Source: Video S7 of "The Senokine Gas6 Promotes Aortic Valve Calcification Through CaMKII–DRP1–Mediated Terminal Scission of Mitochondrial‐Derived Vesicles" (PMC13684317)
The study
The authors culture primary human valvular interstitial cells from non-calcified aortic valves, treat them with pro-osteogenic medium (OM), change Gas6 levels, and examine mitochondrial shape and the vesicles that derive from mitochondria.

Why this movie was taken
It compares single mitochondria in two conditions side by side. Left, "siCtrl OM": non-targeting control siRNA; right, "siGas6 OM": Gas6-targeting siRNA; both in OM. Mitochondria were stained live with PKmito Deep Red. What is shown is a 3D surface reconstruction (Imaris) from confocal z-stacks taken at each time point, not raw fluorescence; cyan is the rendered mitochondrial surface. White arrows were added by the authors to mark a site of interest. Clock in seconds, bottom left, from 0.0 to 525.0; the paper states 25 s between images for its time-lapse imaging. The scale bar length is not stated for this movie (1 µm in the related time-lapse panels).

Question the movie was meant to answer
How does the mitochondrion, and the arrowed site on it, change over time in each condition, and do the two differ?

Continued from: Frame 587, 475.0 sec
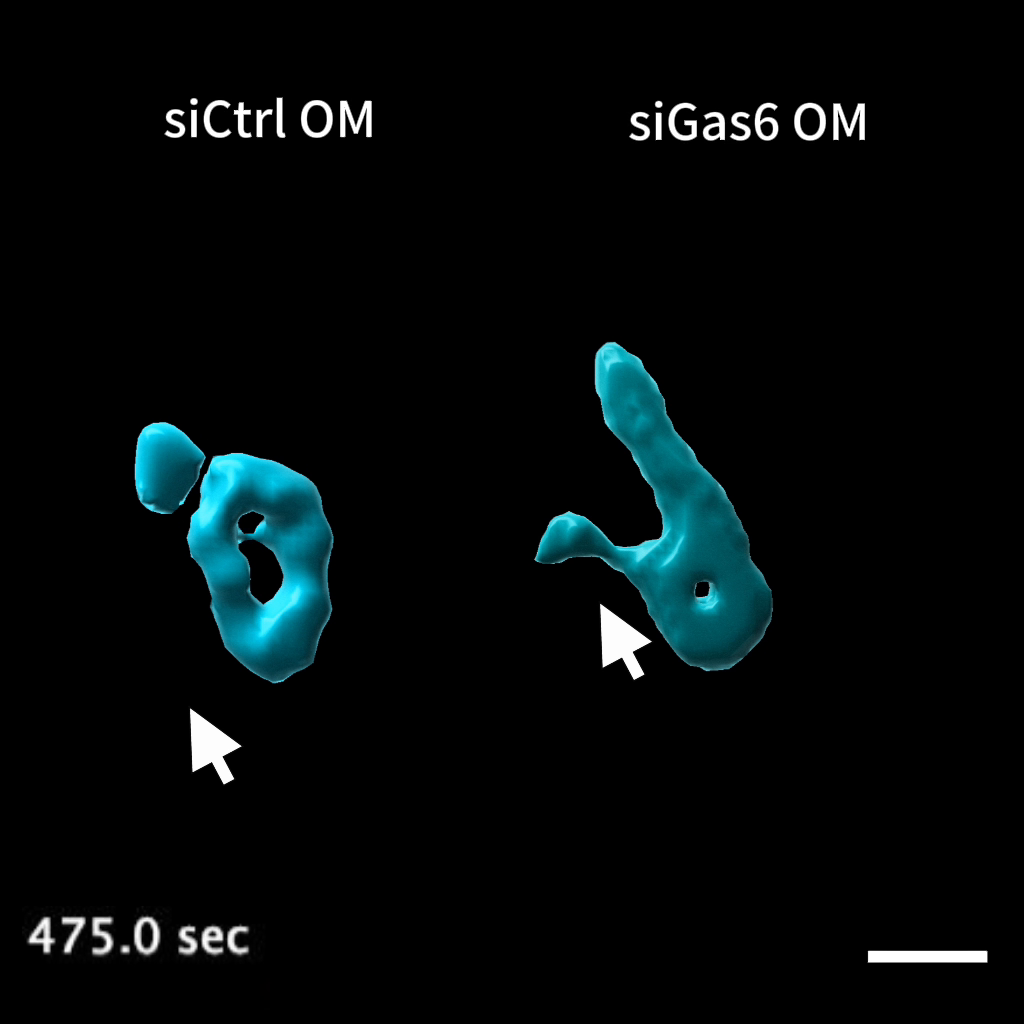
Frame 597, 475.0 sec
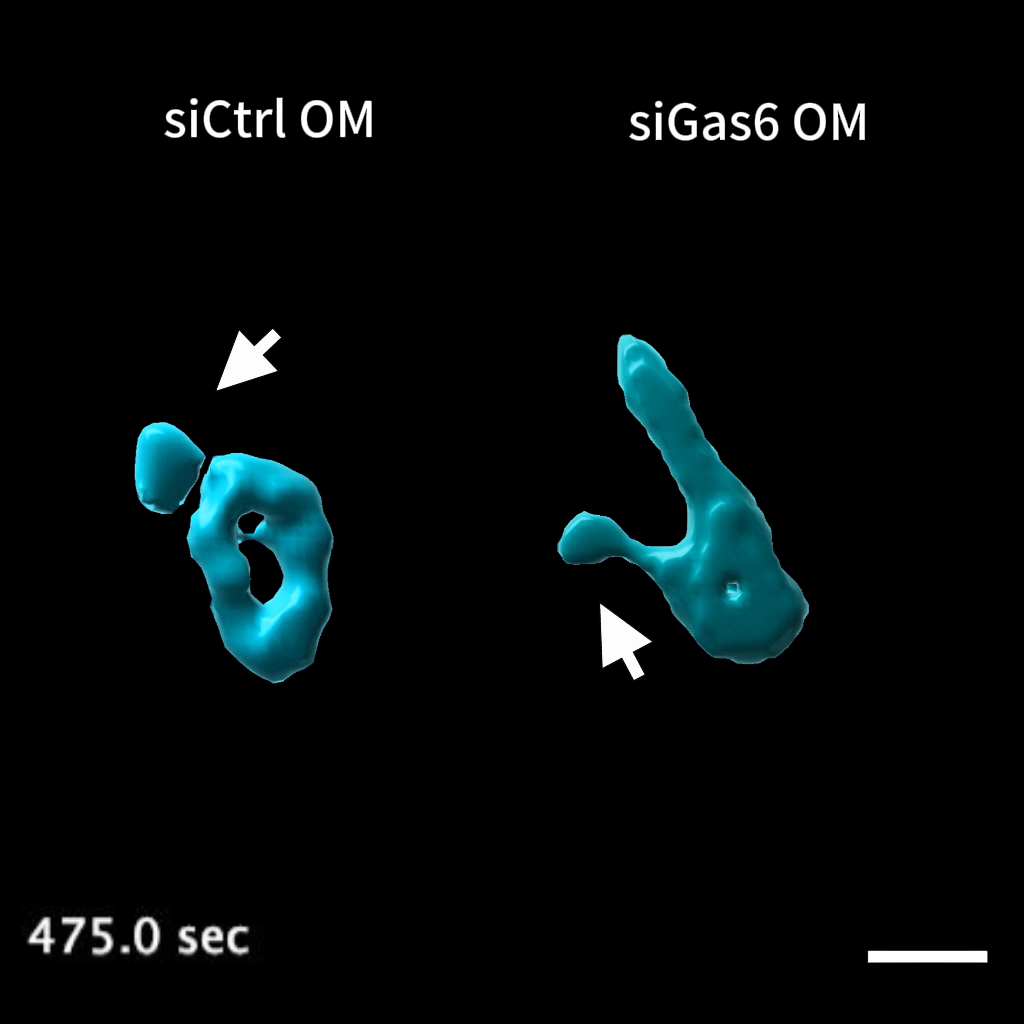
The Gas6-depleted mitochondrion keeps its knob as the whole organelle moves about 0.2 µm (if the bar is 1 µm), with the knob travelling along with the body. The neck has neither broken nor clearly thinned, so this looks like transport or drift of the entire organelle rather than a pull on the knob alone. The knob has become rounder and fuller. Some material may have flowed into it, but it may also have moved back from the volume limit, so the shrinkage I noted earlier at 475 s could have been partly clipping. The body's opening has nearly closed, its blunt end bulges at one corner and the long arm is slimmer, so membrane and matrix are still being redistributed.

The control has not advanced, so its stillness says nothing about whether the separate body stays free. The authors' arrow now marks the gap between that body and the ring, suggesting they read it as a release; it adds no new evidence for a cut there.

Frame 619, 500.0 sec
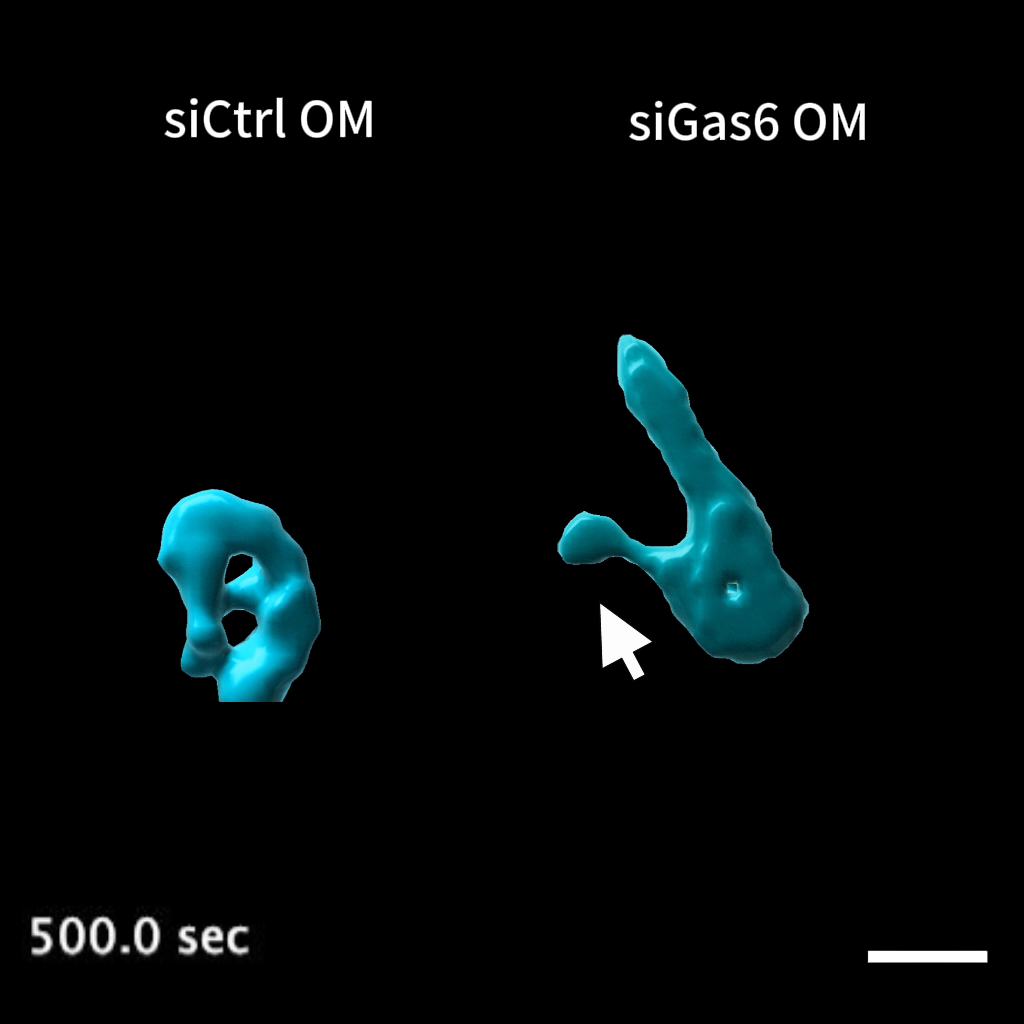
The control mitochondrion no longer has a separate body beside it, and its ring has broadened into a thick, cornered shoulder on the side where that body lay. Outer- and inner-membrane fusion, driven by mitofusins and OPA1 in other cells, could have merged the two within one 25 s step. The body could also have been carried out of view or left out of the rendering. If they merged, the earlier gap marked either a brief split or a segmentation seam, so the second release is now less secure.

The ring has moved about 0.35 µm (if the bar is 1 µm) and runs into its volume limit. The bridge across its opening has thickened into a real crosspiece, making a mere threshold effect less likely. The limb below the shoulder has slimmed and beaded, ending in a small attached knob, so membrane and matrix are probably shifting along it.

The Gas6-depleted mitochondrion is unchanged; its panel had already updated, so this is not evidence of stillness.

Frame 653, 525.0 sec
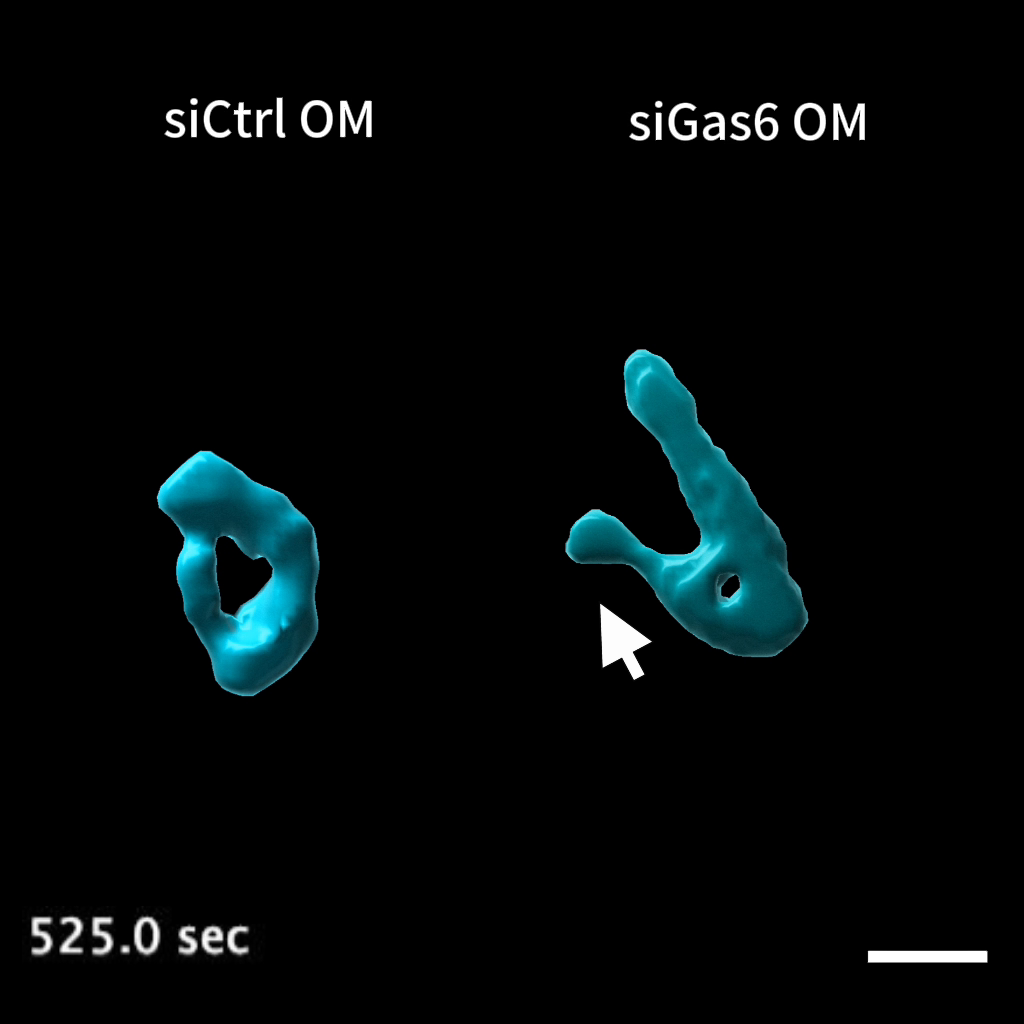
The Gas6-depleted mitochondrion ends the series still joined to its knob, and its neck is relaxing once more. The knob has drawn back slightly and now runs into a thicker, more even neck, so membrane and matrix probably flowed between them. The long arm has shortened and the body's opening has widened, continuing the redistribution seen throughout.

The control ring has moved about 0.3 µm back into view and is whole and closed. Its shoulder has become a blunt, broad-based lobe with a slimmer limb pinched at its base, much like the starting shape, so this may be another budding cycle at a recurrent site. The crosspiece is gone within one step, leaving only a bump; a short-lived branch or a tilt of the ring fits. No separate body is visible.

Over the series, the control's lobe separated clearly once, for two time points, before apparently touching the ring again. Its second separate body was still faintly linked in fluorescence. The Gas6-depleted knob necked repeatedly and was seen detached at most for one time point, in the matched fluorescence. That could fit Gas6 supporting scission or keeping a cut piece apart. One pair without visible DRP1 or MDV markers cannot establish it.

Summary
In valvular interstitial cells under osteogenic medium, both mitochondria drew out a protrusion on a narrowing neck (0-50 s). In other cells, motor pulling and DRP1 constriction produce such necks; neither is visible here. The control, a closed ring, lost its lobe in the update before the clock left 50 s, and the piece was still free at 100 s. The surface then repeats at 125 s. The authors' fluorescence movie of the same mitochondrion (Video S5) shows the piece bridged to the ring at that time, and it was gone by 150 s; it probably rejoined or left view. A second lobe at 450 s was followed by a separate body at 475 s, but a faint fluorescent bridge still joined that body to the ring. Another lobe was present at 525 s.

The Gas6-depleted surface kept its knob throughout. Its neck, 0.3-0.4 µm wide at first, relaxed at 100 s, narrowed to 0.17-0.19 µm by 125-175 s, widened by 200-225 s, narrowed at 250-275 s, and partly reopened at 300 s. It was thinnest at 325-375 s (0.07-0.10 µm), then reopened from 400 s. At the thinnest point the matched fluorescence (Video S6) shows a gap of about 0.2 µm for one image, relinked in the next. The two panels update more slowly than the clock, the Gas6-depleted one most, so late times are approximate and the two sides are not synchronous.

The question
The movie answers partly. It shows how each arrowed site changed: the control lobe narrowed and separated (0-100 s), whereas the Gas6-depleted knob narrowed repeatedly and stayed attached in the reconstruction (100, 275, 375 and 525 s). The difference is smaller than it looks here. In the matched fluorescence, the control piece was free for two images and then apparently rejoined, and the Gas6-depleted knob was without a visible link for one. Both mitochondria can constrict. The remaining difference, a separation of at least 25 s against one brief gap, fits Gas6 supporting scission but does not show that Gas6 causes it. The movie follows one selected mitochondrion per condition, of different starting shapes. It also cannot identify the piece as an MDV: at roughly 0.6 µm it exceeds the 70-150 nm usually given for MDVs (PMC9189329), so a small fission fragment is equally plausible.

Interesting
1. The Gas6-depleted neck tightens and relaxes every few images. DRP1 may assemble without completing a cut. Alternatively, the inner compartment may constrict reversibly, which happens in other cells, at ER contacts, and more often when DRP1 is inhibited (PMC5472732). I am fairly sure of the reversals, not of a rhythm or cause. Red-dye imaging itself can bead fibroblast mitochondria when fission is impaired (PMC11853634), so light dose is a needed control. Faster imaging of an outer-membrane marker, tagged DRP1 and ER, with DRP1 inhibition and Gas6 add-back, would test this.

2. The control piece apparently separated and touched the ring again within about 50 s. In HeLa cells and fibroblasts, fission followed by fusion is the commonest pair of events (PMC3359327), so lasting release may depend on preventing refusion as well as on cutting. Whether contact at 125 s was fusion or overlap is a guess. Photoactivating matrix dye in the piece would show whether contents mix.

3. The control stays ring-shaped, and the Gas6-depleted body has an opening that changes size. In other work, ROS from respiratory-chain inhibition turns tubules into donuts, reversibly (reviewed in PMC10997448). The control ring is convincing; the small opening depends on the surface threshold, and stress is a guess. Super-resolution imaging with membrane-potential and ROS reporters, counting rings in both conditions and in normal medium, would test it.

